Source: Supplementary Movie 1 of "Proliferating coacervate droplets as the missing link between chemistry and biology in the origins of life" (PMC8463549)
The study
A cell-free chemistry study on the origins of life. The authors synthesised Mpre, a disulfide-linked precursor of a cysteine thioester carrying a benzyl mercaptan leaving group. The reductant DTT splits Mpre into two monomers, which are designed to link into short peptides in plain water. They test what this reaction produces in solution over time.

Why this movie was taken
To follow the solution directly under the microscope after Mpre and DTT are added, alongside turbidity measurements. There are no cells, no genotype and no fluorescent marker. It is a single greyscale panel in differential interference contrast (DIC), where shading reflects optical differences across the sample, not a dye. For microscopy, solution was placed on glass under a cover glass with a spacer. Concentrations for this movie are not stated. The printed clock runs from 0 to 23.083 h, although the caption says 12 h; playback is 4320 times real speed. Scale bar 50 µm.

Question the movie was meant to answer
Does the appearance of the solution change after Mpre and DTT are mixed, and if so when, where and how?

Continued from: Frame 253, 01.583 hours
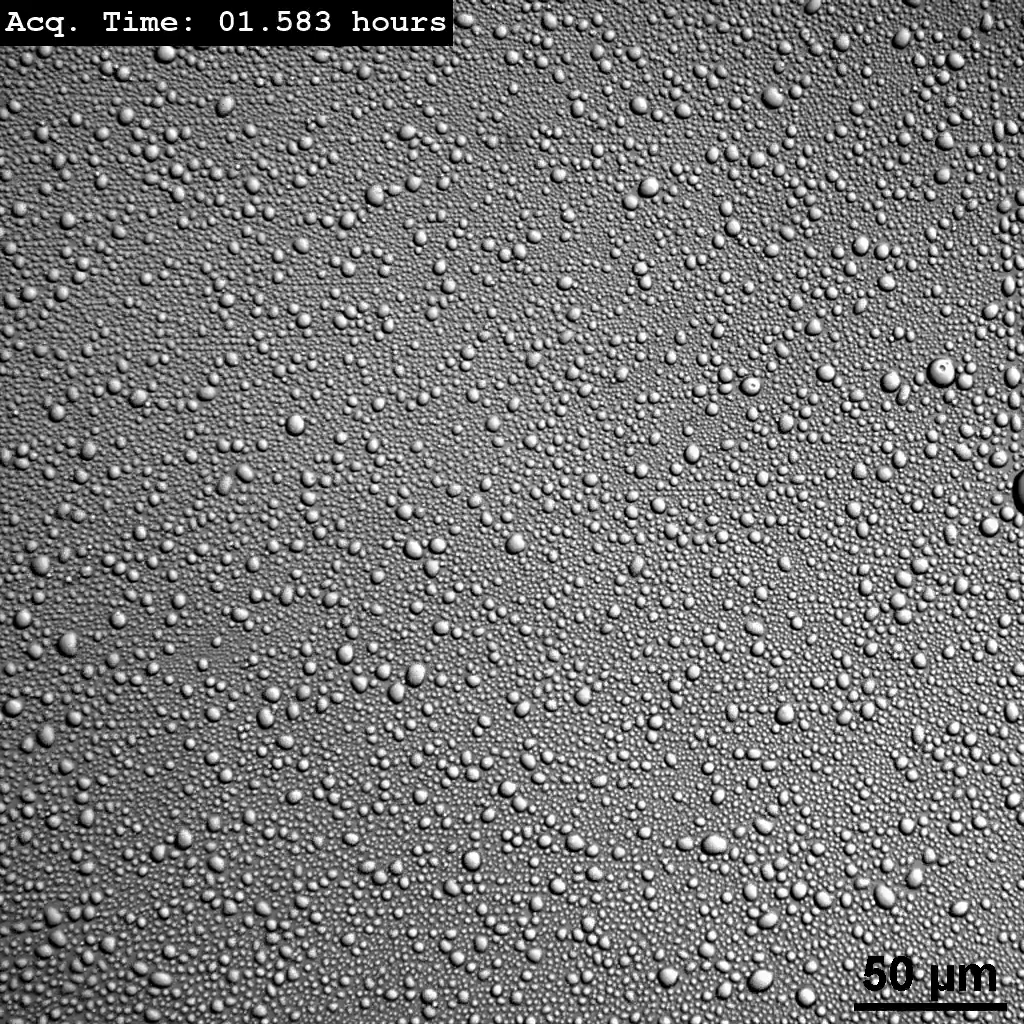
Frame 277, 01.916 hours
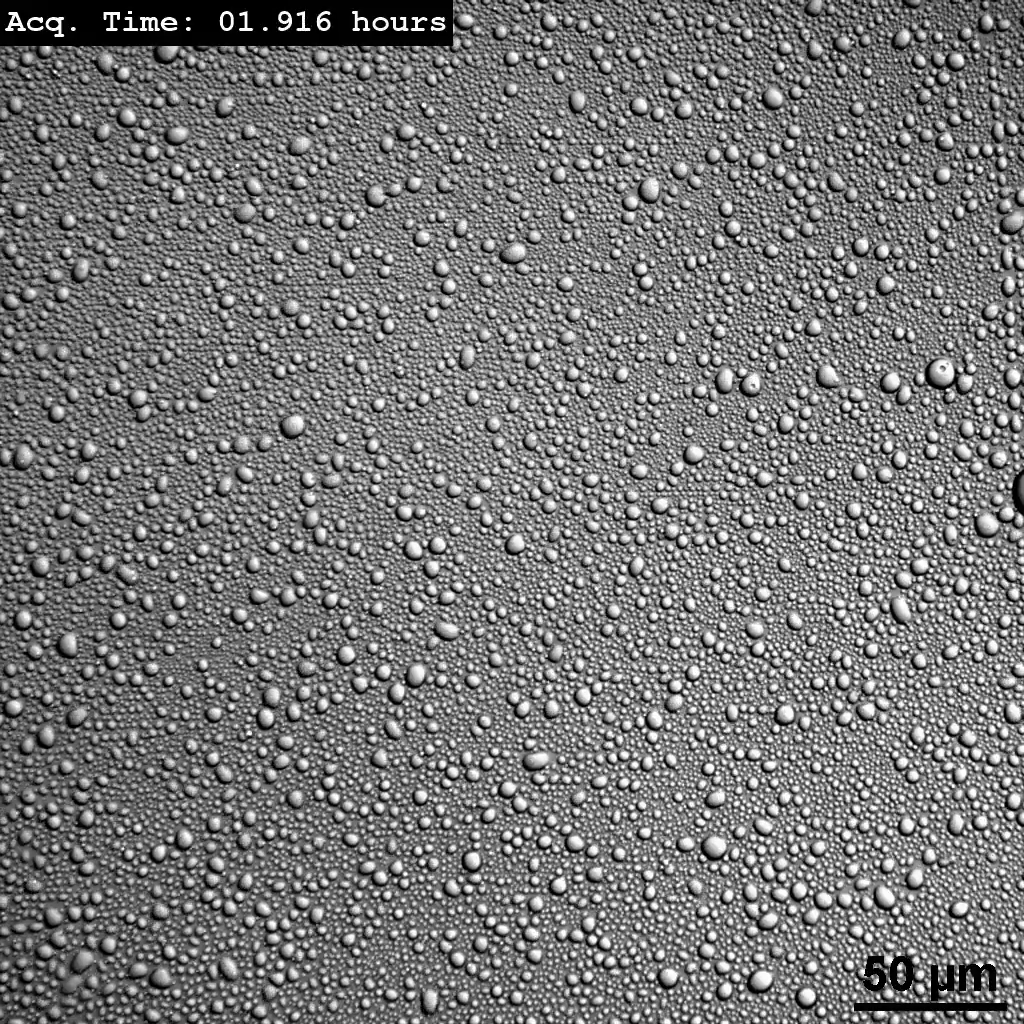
Fusion between neighbours now does more of the remodelling, while settling has dwindled to a few abrupt arrivals a minute. Near the centre bottom, two adjoining droplets were replaced by 1.750 h by one oval about 9 by 6 µm. By 1.916 h a similar pair in the upper centre had also given way to one oval. Right of centre, a droplet about 5 µm across became a larger teardrop by 1.916 h, as expected if it has taken in a neighbour or arrival but not yet rounded up. With views about ten minutes apart, the mergers themselves are not resolved.

The slender body in the lower right and the oval beside the pitted droplet both appeared by 1.750 h and remain elongated ten minutes later. Probably their edges are pinned to the glass, though a viscous droplet phase would also relax slowly.

A large soft-edged body at the lower left is probably a droplet still above the focal plane, so some supply persists. The 9 µm droplet hardly changes, but the carpet keeps thinning, by about a tenth in these 20 minutes. Small droplets are therefore still being lost, whether by fusion or by ripening. None of this requires new product.

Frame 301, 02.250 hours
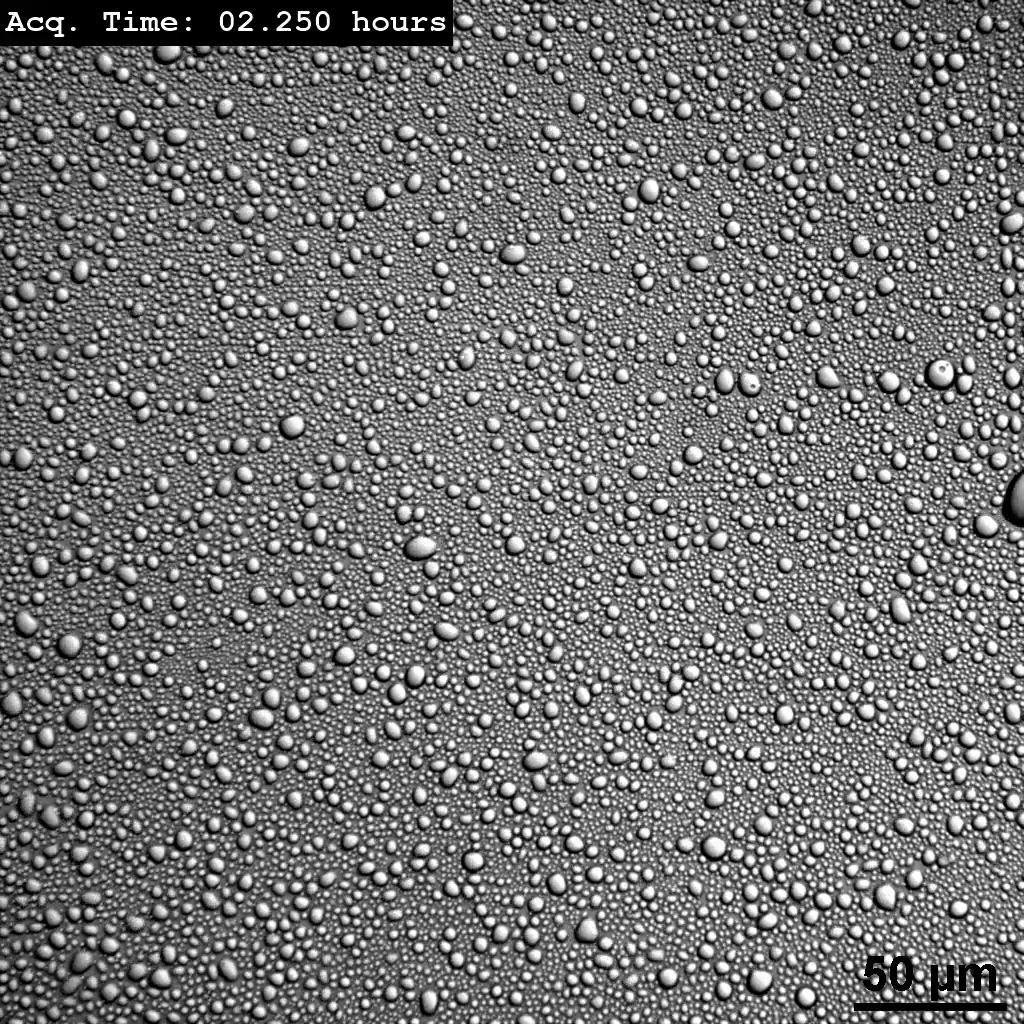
Fusion between neighbours keeps remodelling the droplet layer, and one site now shows it proceeding in steps. Just left of centre, the left member of a cluster of three had enlarged by 2.083 h. By 2.250 h its right-hand neighbour was gone and a single oval about 10 by 7 µm lay there, while the third droplet below stayed separate. Farther up and left, a cluster of smaller droplets was replaced by one body about 7 µm wide by 2.083 h. These bodies persist where their neighbours vanished, as expected if each merger widens a droplet's reach.

The 9 by 6 µm oval near the centre bottom is now shorter and rounder. This supports a liquid driven by surface tension, slowed by viscosity or pinned edges.

The 9 µm droplet barely changes and the carpet thins only slightly in these 20 minutes, so this interval says little about ripening. Abrupt arrivals are down to two or three a minute, and soft-edged bodies at the lower left may be among the last still settling. The dark body at the right edge has expanded, fitting a growing or advancing air bubble. Continued chemistry remains unproven.

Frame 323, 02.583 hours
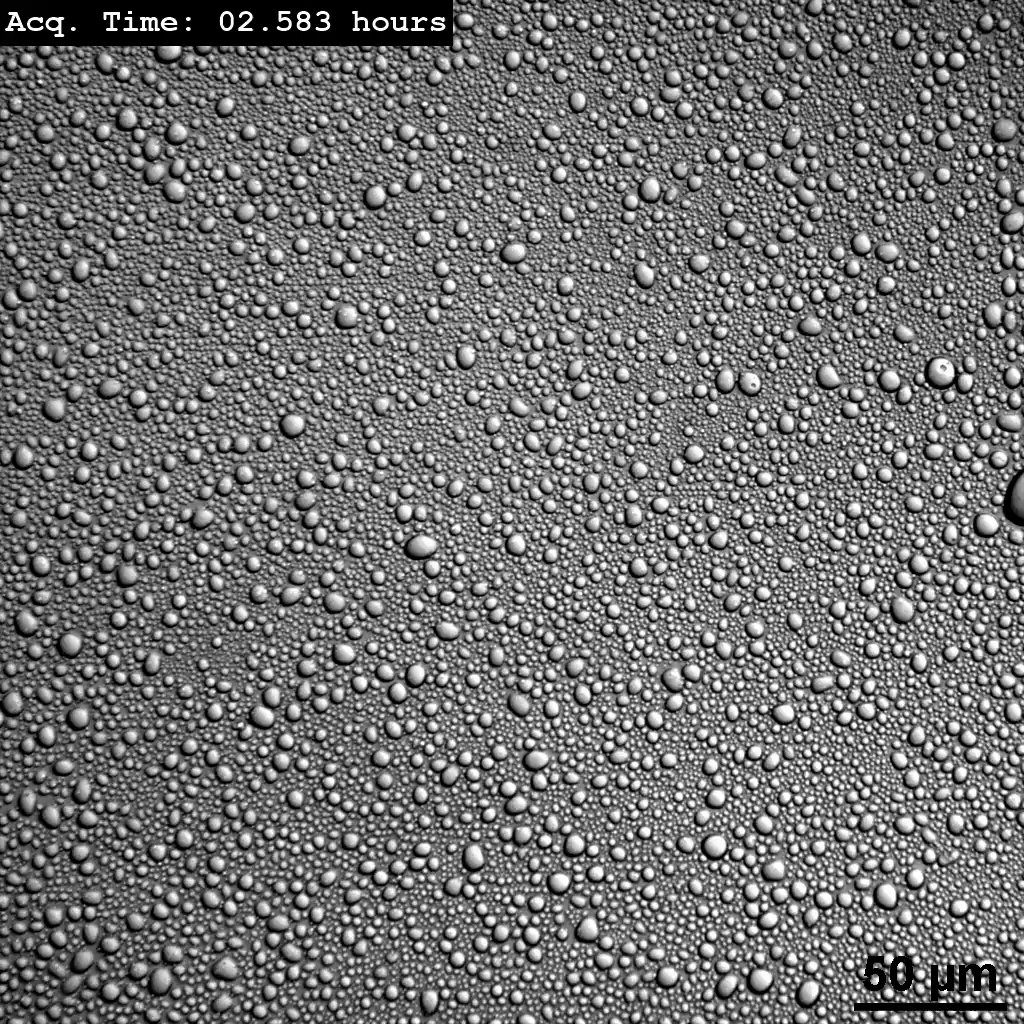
Fusion keeps concentrating the second phase into fewer, larger droplets in places, with no sudden change in the system. The views are 20 minutes apart, so the mergers are again inferred. In the upper right, two touching droplets have been replaced by one oval, and a close cluster right of the lower centre has become a single body. Several roughly 6-7 µm droplets now sit where only smaller ones lay, including one above the row of large droplets on the right and one just below centre. Some newcomers have softer shading, so they may be recent arrivals not fully in the focal plane, though abrupt arrivals now number only about two a minute.

The slender body in the lower right is now broader and rounder, which fits slow relaxation under surface tension, perhaps with added material. The 10 by 7 µm oval stays oval, probably because its edge is pinned. The 9 µm droplet barely changes, but the smaller droplets around it keep thinning out, by about a tenth since 2.250 h. The images cannot tell whether they fuse with neighbours or dissolve into them.

The dark body at the right edge has stopped expanding, so my suggestion of a steadily growing bubble was too strong.

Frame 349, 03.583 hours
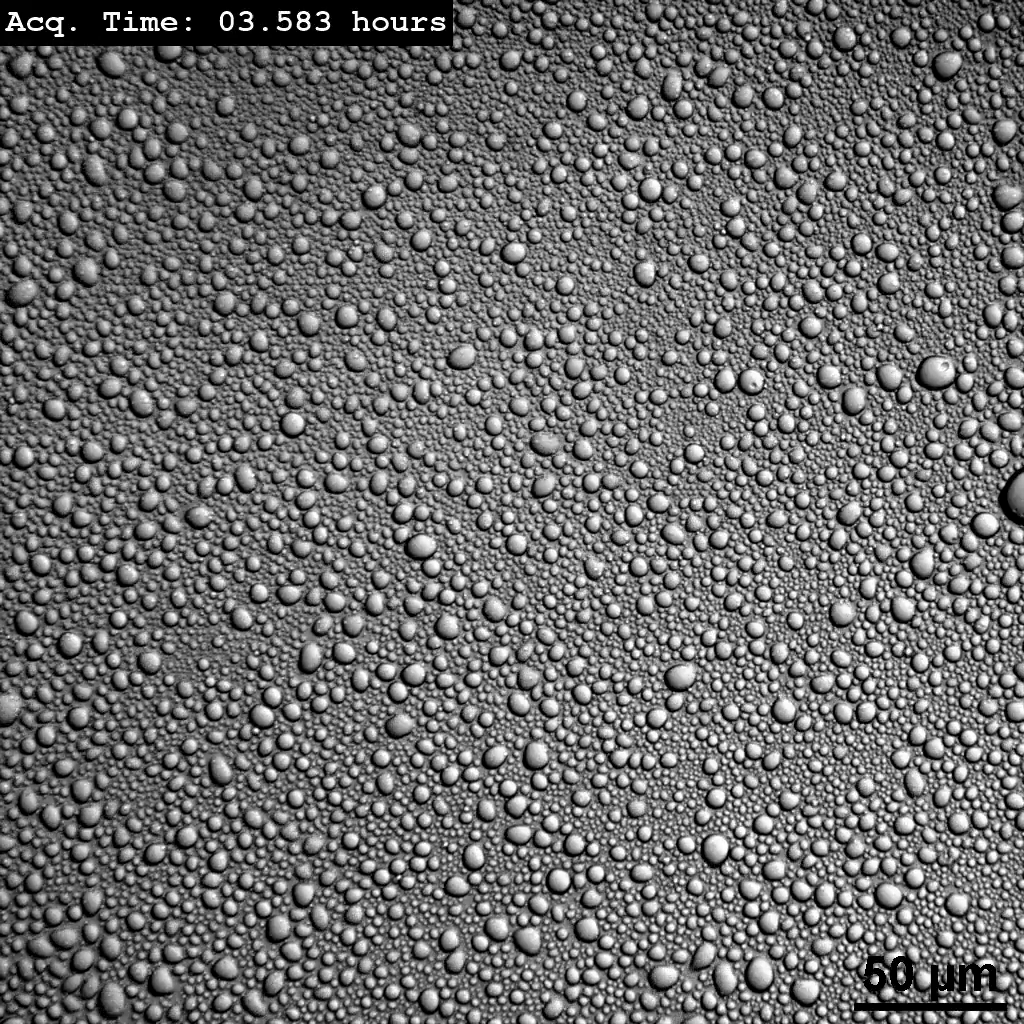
Fusion is still reshaping the droplet layer, and it has now reached the 9 µm droplet I had been using as a sign of stability. By 2.916 h that droplet had become an oval about 13 by 11 µm, spreading over the spot where a smaller left-hand neighbour had sat, and it then kept roughly that size. A jump followed by a plateau fits a merger better than slow molecular ripening. Its small pit remains inside, so that feature, perhaps an inclusion, survived.

The same happened elsewhere: a touching pair right of the lower centre had become a single oval about 10 µm long by 2.916 h, and a cluster in the upper right was one droplet by 3.583 h. With images 20 minutes apart, settling droplets could also have contributed, though by now fewer than two arrive abruptly each minute.

Many small droplets persist between the larger ones, but they are thinning out across the field, already so in the sharp view at 2.916 h. Softer focus exaggerates the coarseness of the upper left at 3.583 h. The material is still liquid enough to merge, though whether peptide is still forming remains unknown.

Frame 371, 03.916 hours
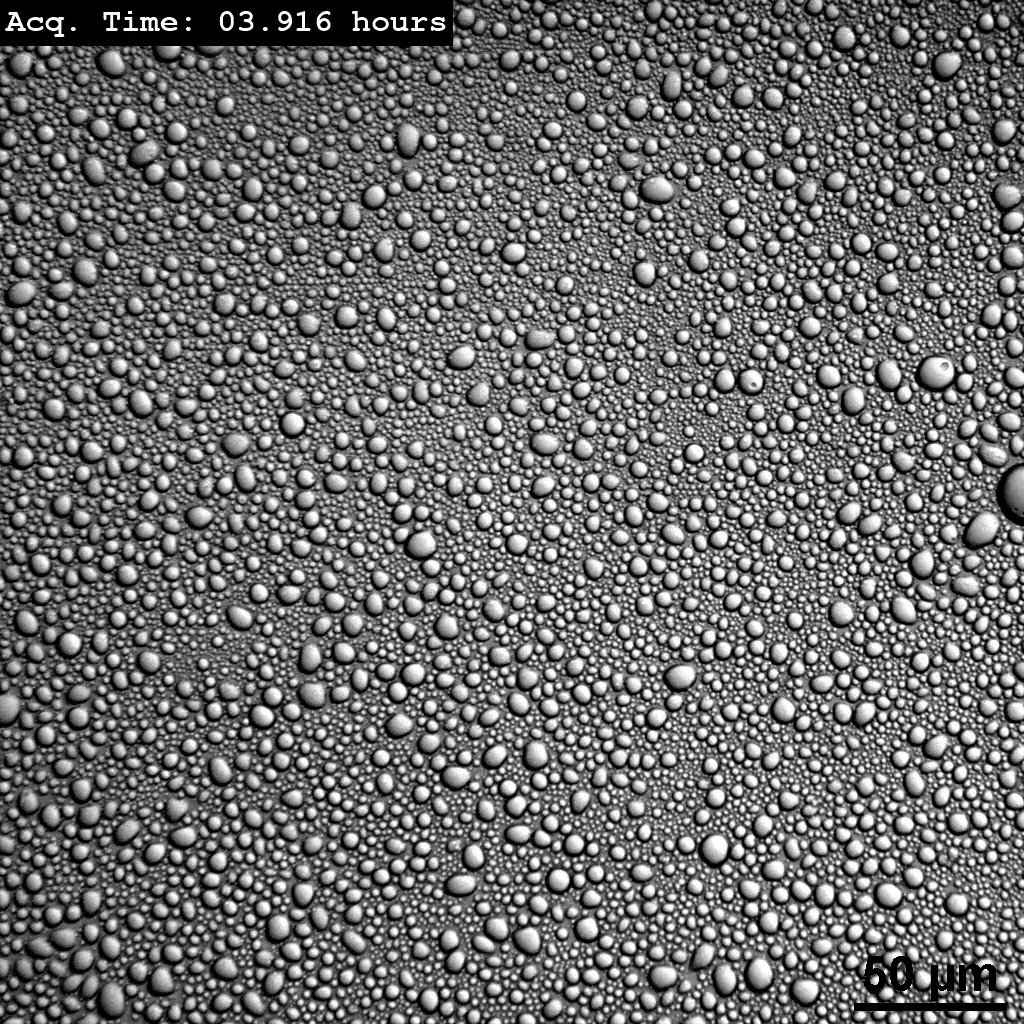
The droplet layer keeps coarsening by local fusion, and large droplets are taking in their smaller neighbours. Near the right edge, a droplet about 8 µm across is now a tilted oval roughly 12 by 9 µm. In the upper centre, a round droplet and its adjoining neighbour have given way to one oval about 11 µm long. Just above centre, one oval now occupies the site of a cluster. Several of these ovals have not rounded up, as expected if their edges are pinned or their liquid is viscous. Smooth gaps beside some, such as the tall oval in the upper left, are probably glass vacated as the droplets drew together.

The 13 by 11 µm droplet hardly changes, so its growth remains episodic, which favours merging. The fine droplets are visible again in the upper left now that focus is sharper, but they are genuinely fewer: the whole field holds about a fifth fewer droplets per unit area than in the equally sharp view at 2.916 h. Focus therefore explains only part of the coarser look at 3.583 h. These changes redistribute existing material and do not show new chemistry.

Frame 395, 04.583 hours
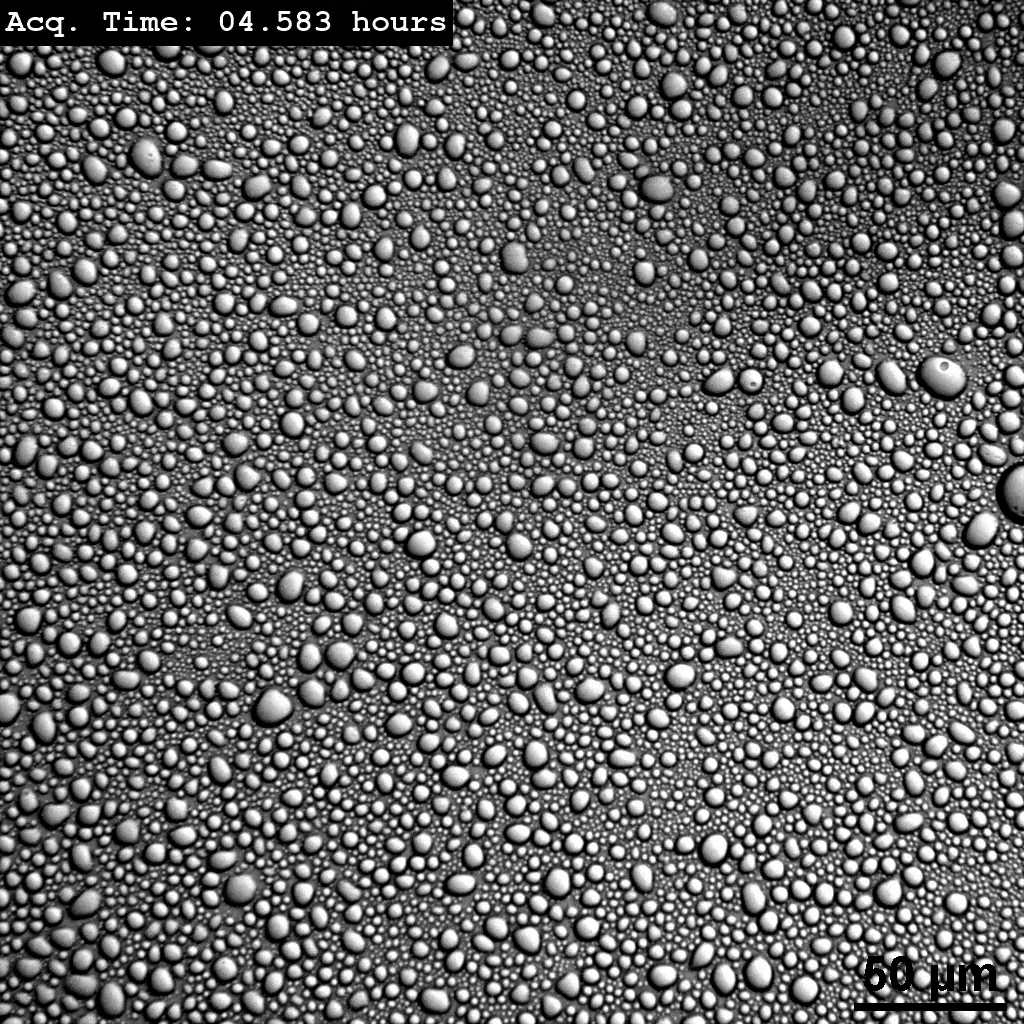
Coarsening continues in discrete steps, and the pitted droplet near the right edge has made another. By 4.250 h it had grown from about 13 by 11 to 16 by 14 µm. Its two adjoining neighbours on the right, each about 5-6 µm long, were gone, with the droplet bulging over their place and smooth bare ground left where the upper one had been. An hour-scale dissolution would not vacate the spot so abruptly, so this is strong indirect evidence of fusion. Those two look too small to supply the whole gain, so a settling droplet or flatter spreading on the glass may have added to it. By 4.583 h its outline had become smoother, and the pit persists.

Toward the lower left, a droplet of about 7 µm had become one of about 12 µm by 4.250 h and then held its size. Farther up, a new oval about 11 µm long appeared by 4.583 h.

Contact is still not enough for quick fusion: right of centre, a dark-centred droplet about 8 µm across stays separate from a neighbour that has become teardrop-shaped. Many fine droplets remain in the gaps. The second phase is still mobile enough to merge, but ongoing ligation is neither shown nor required.

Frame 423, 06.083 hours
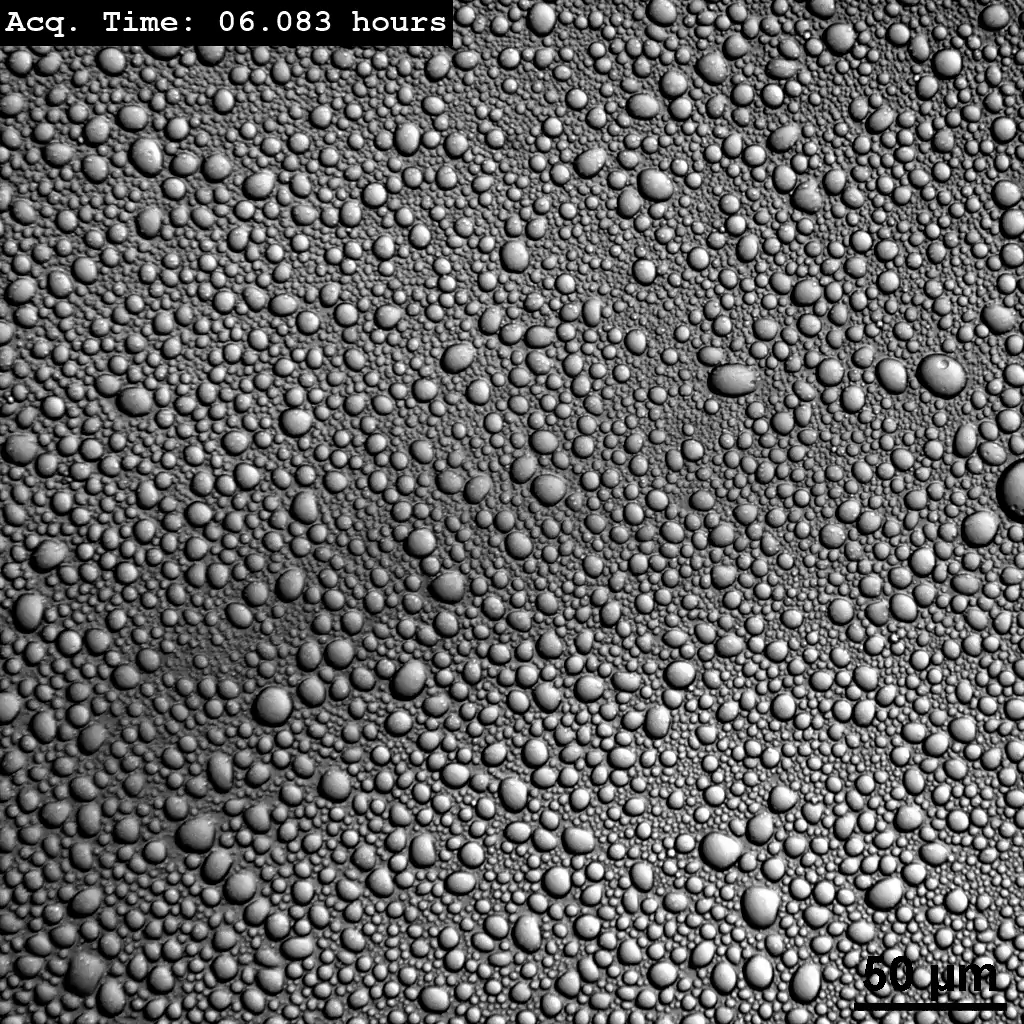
Fusion keeps coarsening the second phase, and the slow pair right of centre has now joined. Its teardrop-shaped member had rounded up by 5.083 h while still separate from the dark-centred one, but by 5.583 h one oval about 15 by 10 µm spanned both sites. The dark mark remained at its right end, as expected if the smaller droplet brought it along, so this is strong indirect evidence of a merger. The oval has not rounded up half an hour later, again suggesting pinned edges or viscous liquid.

Other sites also change stepwise: in the lower right, two droplets roughly 12-13 µm across appeared by 5.583 h and then kept their size, while the pitted droplet stays near 16 by 14 µm.

By 6.083 h many droplets carry tiny bright specks, and the finest carpet has a flatter, less distinct relief. The specks could be small inclusions, newly separated material or particles landing on top. Contrast fell across the whole field at the same time, so a focus shift may explain part of this; I would not yet call it solidification or new peptide.

